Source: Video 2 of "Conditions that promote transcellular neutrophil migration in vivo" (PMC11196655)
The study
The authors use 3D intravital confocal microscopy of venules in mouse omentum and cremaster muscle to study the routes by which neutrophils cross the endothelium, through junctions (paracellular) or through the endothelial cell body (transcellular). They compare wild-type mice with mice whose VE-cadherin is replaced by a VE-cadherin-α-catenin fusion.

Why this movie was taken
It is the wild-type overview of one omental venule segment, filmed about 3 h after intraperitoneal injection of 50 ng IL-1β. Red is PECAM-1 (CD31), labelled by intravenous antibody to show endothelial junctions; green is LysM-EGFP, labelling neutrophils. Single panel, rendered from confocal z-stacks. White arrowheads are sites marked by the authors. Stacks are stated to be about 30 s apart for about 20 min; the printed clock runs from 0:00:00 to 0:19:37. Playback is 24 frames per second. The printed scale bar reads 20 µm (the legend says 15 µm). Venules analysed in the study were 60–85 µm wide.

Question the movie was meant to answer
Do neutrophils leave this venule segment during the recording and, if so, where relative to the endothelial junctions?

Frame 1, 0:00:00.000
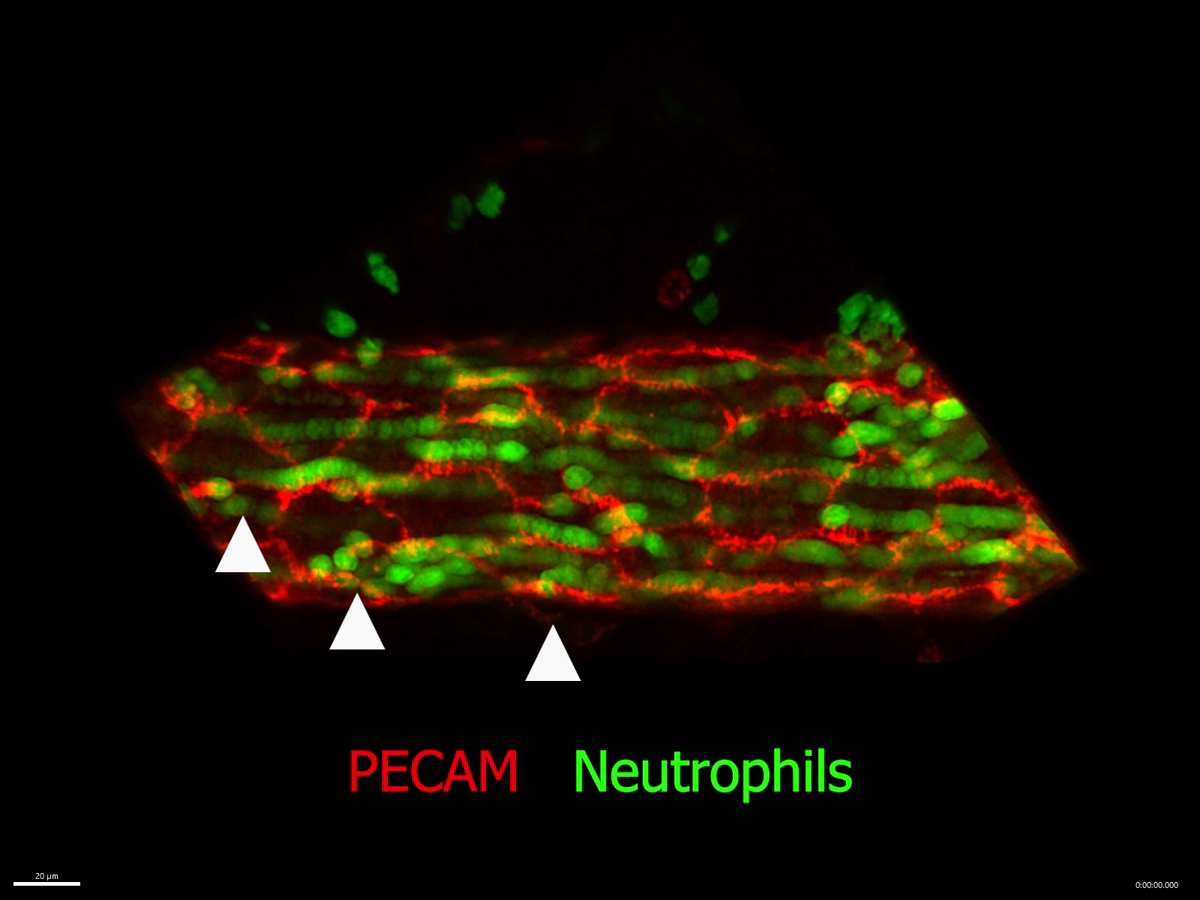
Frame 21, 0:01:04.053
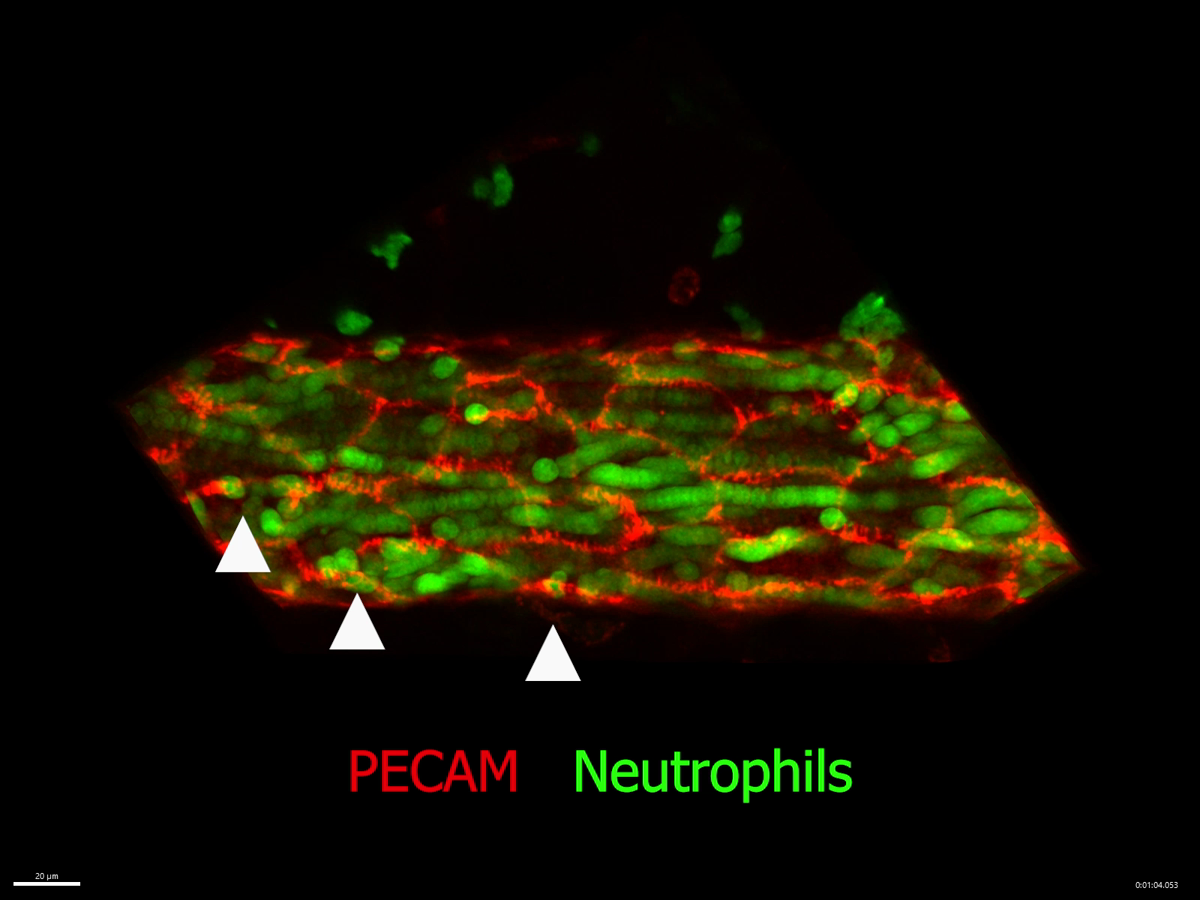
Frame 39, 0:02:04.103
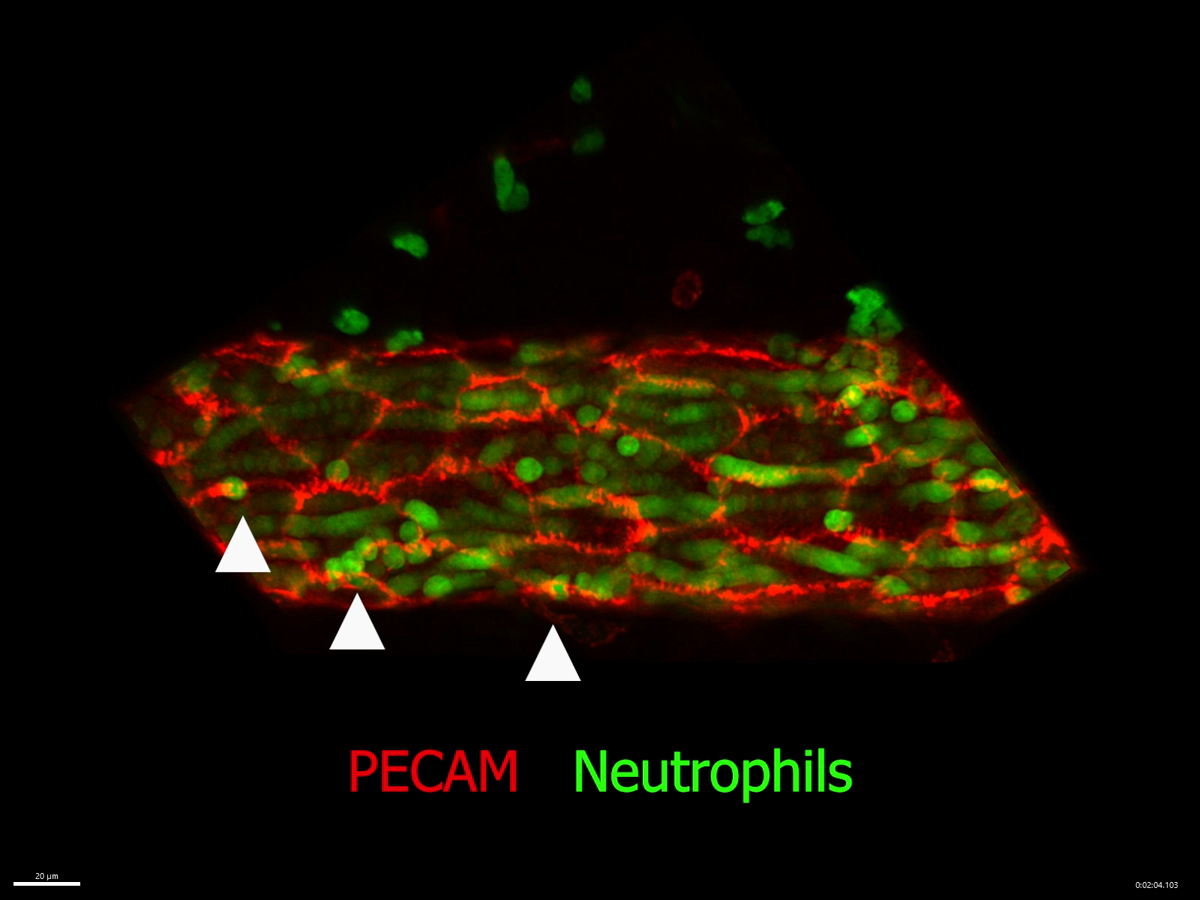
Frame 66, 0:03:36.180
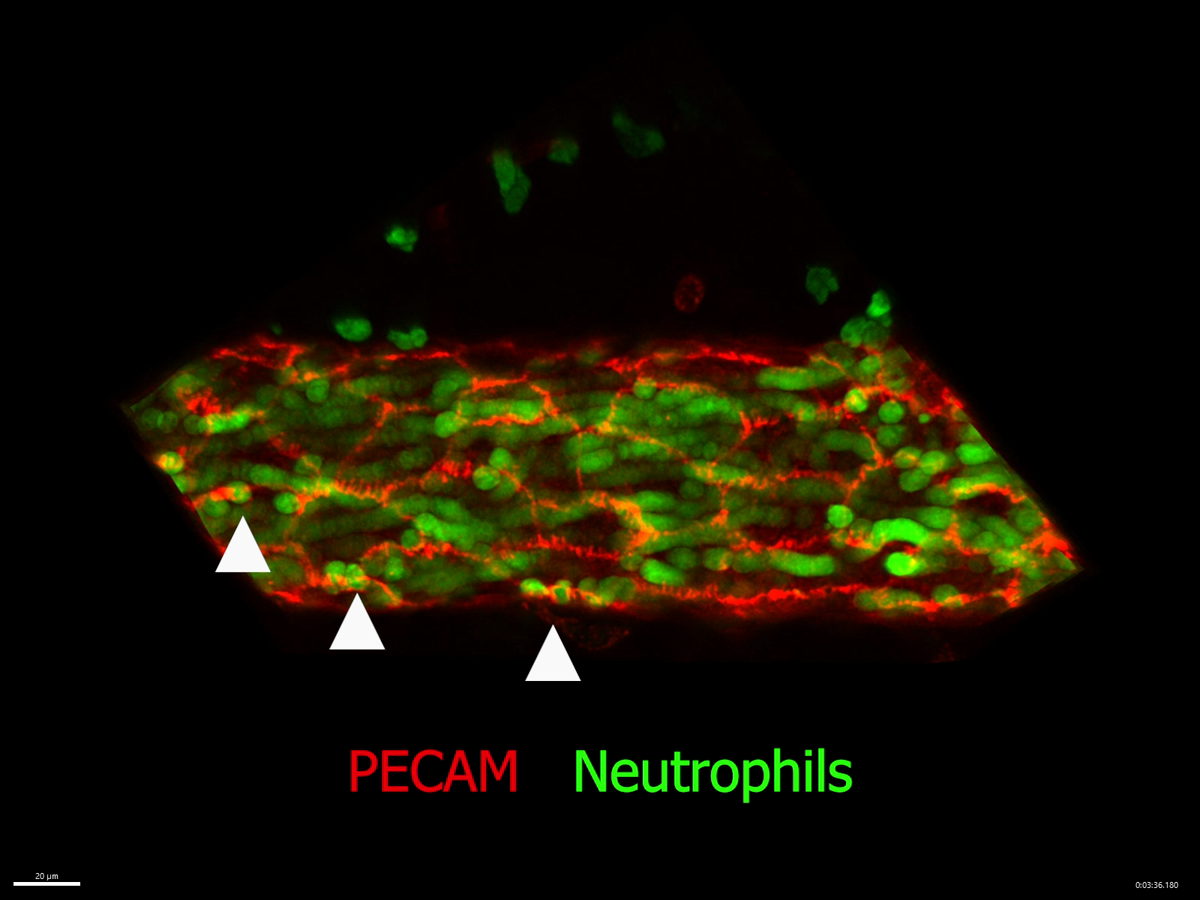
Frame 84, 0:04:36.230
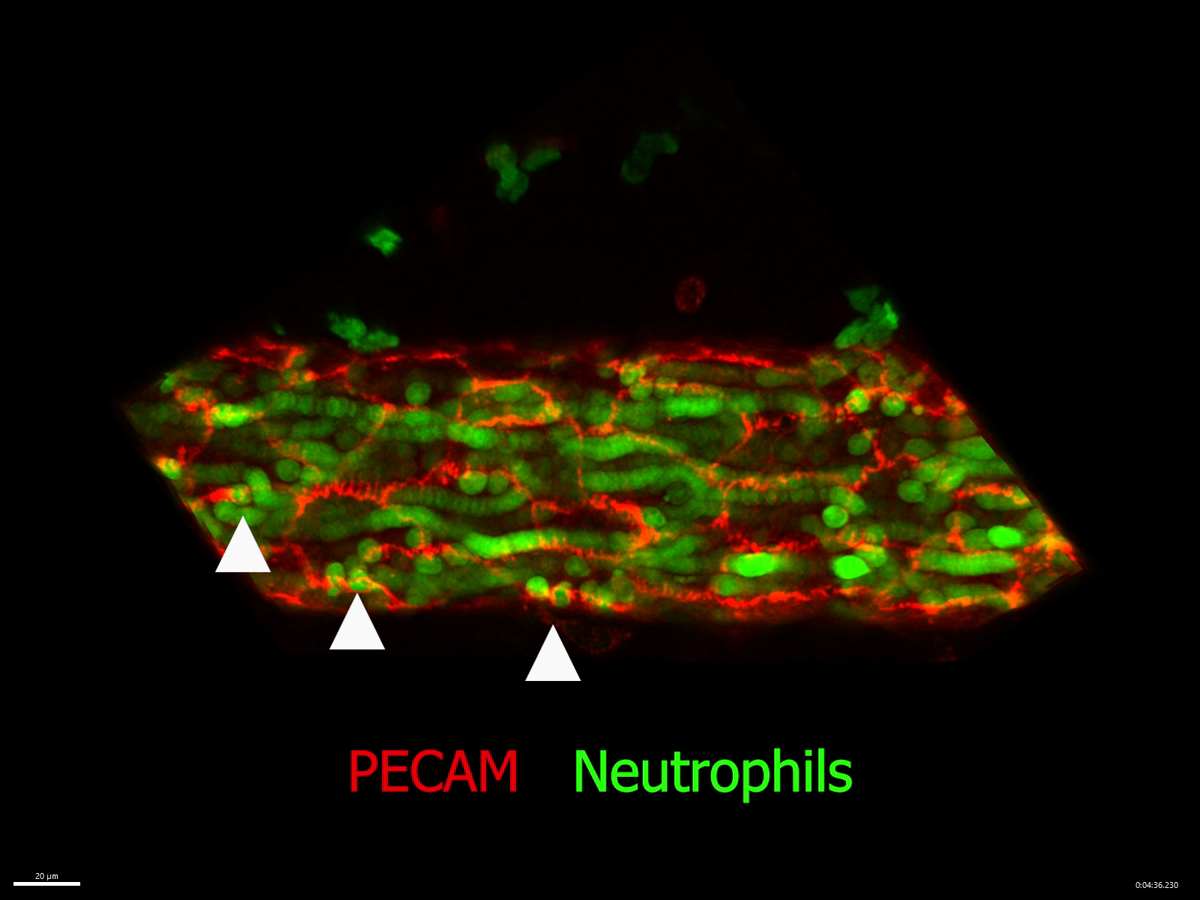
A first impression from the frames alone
A faint PECAM-1-labelled, speckled body lies directly outside the main exit hotspot. A weakly labelled reticulate patch, roughly 20-25 µm across, is visible outside this wall from the first frame. Later it looks more like a row of brighter puncta. No note describes it. Puncta of intravenous antibody outside the vessel could be label taken up by a perivascular phagocyte, or part of a small vessel. In other tissues perivascular macrophages place neutrophil exit sites by secreting chemokine, so its position beside the longest-lived pore may not be chance (inference).

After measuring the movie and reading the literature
A dye-collecting cell sits beside two exit holes
Just outside a small inflamed vein, a body that looks like a cell carrying the injected vessel-staining antibody lies about 7 micrometres from two of the eight marked exit holes of white blood cells, but such bodies are common in this tissue and one example cannot show that it guides the exits.

What cannot be tested comes first: there is no cell marker, no control antibody and no second venule with pores and such a body, so neither identity nor any effect on neutrophil exit can be decided.

What is seen is solid. Outside the lower wall, beside two neighbouring pores, lies one cell-sized body carrying the PECAM-1 label, visible from the first frame in both renderings. At frame 90 it has a closed rim, inner speckles and a process to the wall, about 25 x 13 µm by the printed bar.

Its later look has two causes. Vessel and body shift down together by about 30 pixels, and the lower rim leaves the recorded volume, which helps to make a row of puncta. Independently, label increases in 3 of 3 measurable bodies: this one about doubles, an elongated one rises fourfold and a round one, tracked away from the wall, by about 1.5 to 1.6 times, while the venule stays stable or dims. A fourth faint blob shows no trend. Some focus change cannot be excluded, but continued antibody accumulation is the simpler reading.

Supplementary Video 1 offers a specificity test. Of 85 small red bodies off the vessels, 27 also carry the HEV antibody MECA-79, against 8 of 419 at shifted positions and 1.7% of capillary pixels. Two unrelated antibodies in one body favours scavenging over true PECAM-1 expression. But 58 of 85 do not carry both, autofluorescence is not controlled, and the body beside the pores could not be tested this way. A resident macrophage is my best guess; lack of bright EGFP does not argue against it, as the animals were marrow chimeras. Mast cell, stromal cell and capillary stub remain.

The idea that it places exits is unsupported. Two of 8 marked pores are about 7 µm from it in projection; the other six are 40-91 µm away. Counting the pair as one site, chance gives at least one of seven within 10 µm in 25% of cases, or at least one of four on the lower wall in 42%; counting the pores as independent gives 4%. The pair was noticed before it was tested. One pore was already faintly open at the start. Neutrophils gather between wall and body, and I saw none pass the body into tissue in the frames viewed.

The paper does not mention such bodies, though specks appear in its figures. The nearest paper opened, PMC9672103, ties pericyte-layer hotspots to mast cells, with endothelial crossing unaffected. What is left as new is small: labelled omental perivascular bodies that brighten during imaging.

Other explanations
1. Mast cell (about 13%). For: perivascular, linked to hotspots in cremaster. Against: no marker; long process and rim are not specific.
2. Capillary stub (about 13%). For: PECAM-1 positive; Fig. 7a shows side vessels beside omental venules. Against: both ends lie inside the projected field in frames 1-90, no junction lines, far dimmer than the venule, no blood cells seen in it.
3. Pericyte, fibroblast or other cell truly bearing surface PECAM-1 (about 15%). For: smooth rim at frame 90; 58 of 85 video 1 bodies have only the PECAM-1 label. Against: isolated body with growing puncta.
4. Autofluorescence or display artefact (about 4%). For: green rises slightly; MECA-79 double signal could in part be autofluorescence. Against: red grows in 3 of 3 bodies, and the body moves with tissue.
Chance proximity: 4.1% of junction pixels lie within 10 µm of the body: P = 0.04 for at least 2 of 8 independent pores, but 0.25 for at least 1 of 7 sites when the adjacent pair is one site. On the lower wall 12.6% qualify: P = 0.42 for at least 1 of 4 sites. The body was chosen after seeing the pores, and depth is lost.

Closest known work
PMC9672103 (opened by passages): in TNF-inflamed cremaster, about 70% of neutrophil hotspots through the pericyte layer lie within 10 µm of a perivascular mast cell. Same: neutrophils leaving beside a perivascular cell, CD31/LysM-EGFP intravital imaging. Differs: cells identified by CD117, pericyte-layer exits; endothelial crossing was unchanged without mast cells, whereas the present pores are endothelial. Left as new: only that omental perivascular bodies, identity unknown, gain anti-CD31 during imaging and one of them lies beside two pores.
PMC6456621 (search abstract only): entry and exit hotspots; no labelled perivascular body.
PMC11473146 (search abstract only): retinal perivascular macrophages regulate infiltration; other tissue.
PMC4785224 (search abstract only): neutrophil exit through omental HEVs; no perivascular cell in the part shown.
PMC11196655: source paper, opened. The skin perivascular-macrophage work that the first reader's idea resembles was not found by search and remains a lead.

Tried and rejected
A fixed-ROI trace was discarded because arrowheads and wall entered it. My first round-body trace fell, from 148 to about 80, against the uptake reading; its centre lay nearer the wall than the visible cell, and when the cell itself was tracked with the wall excluded it rose. The faint left blob gave no trend. Order of body and pore could not be tested, because pore C is already open at frame 1. Literature searches for i.v. antibody uptake by perivascular macrophages gave no direct match. Scripts in checks failed.

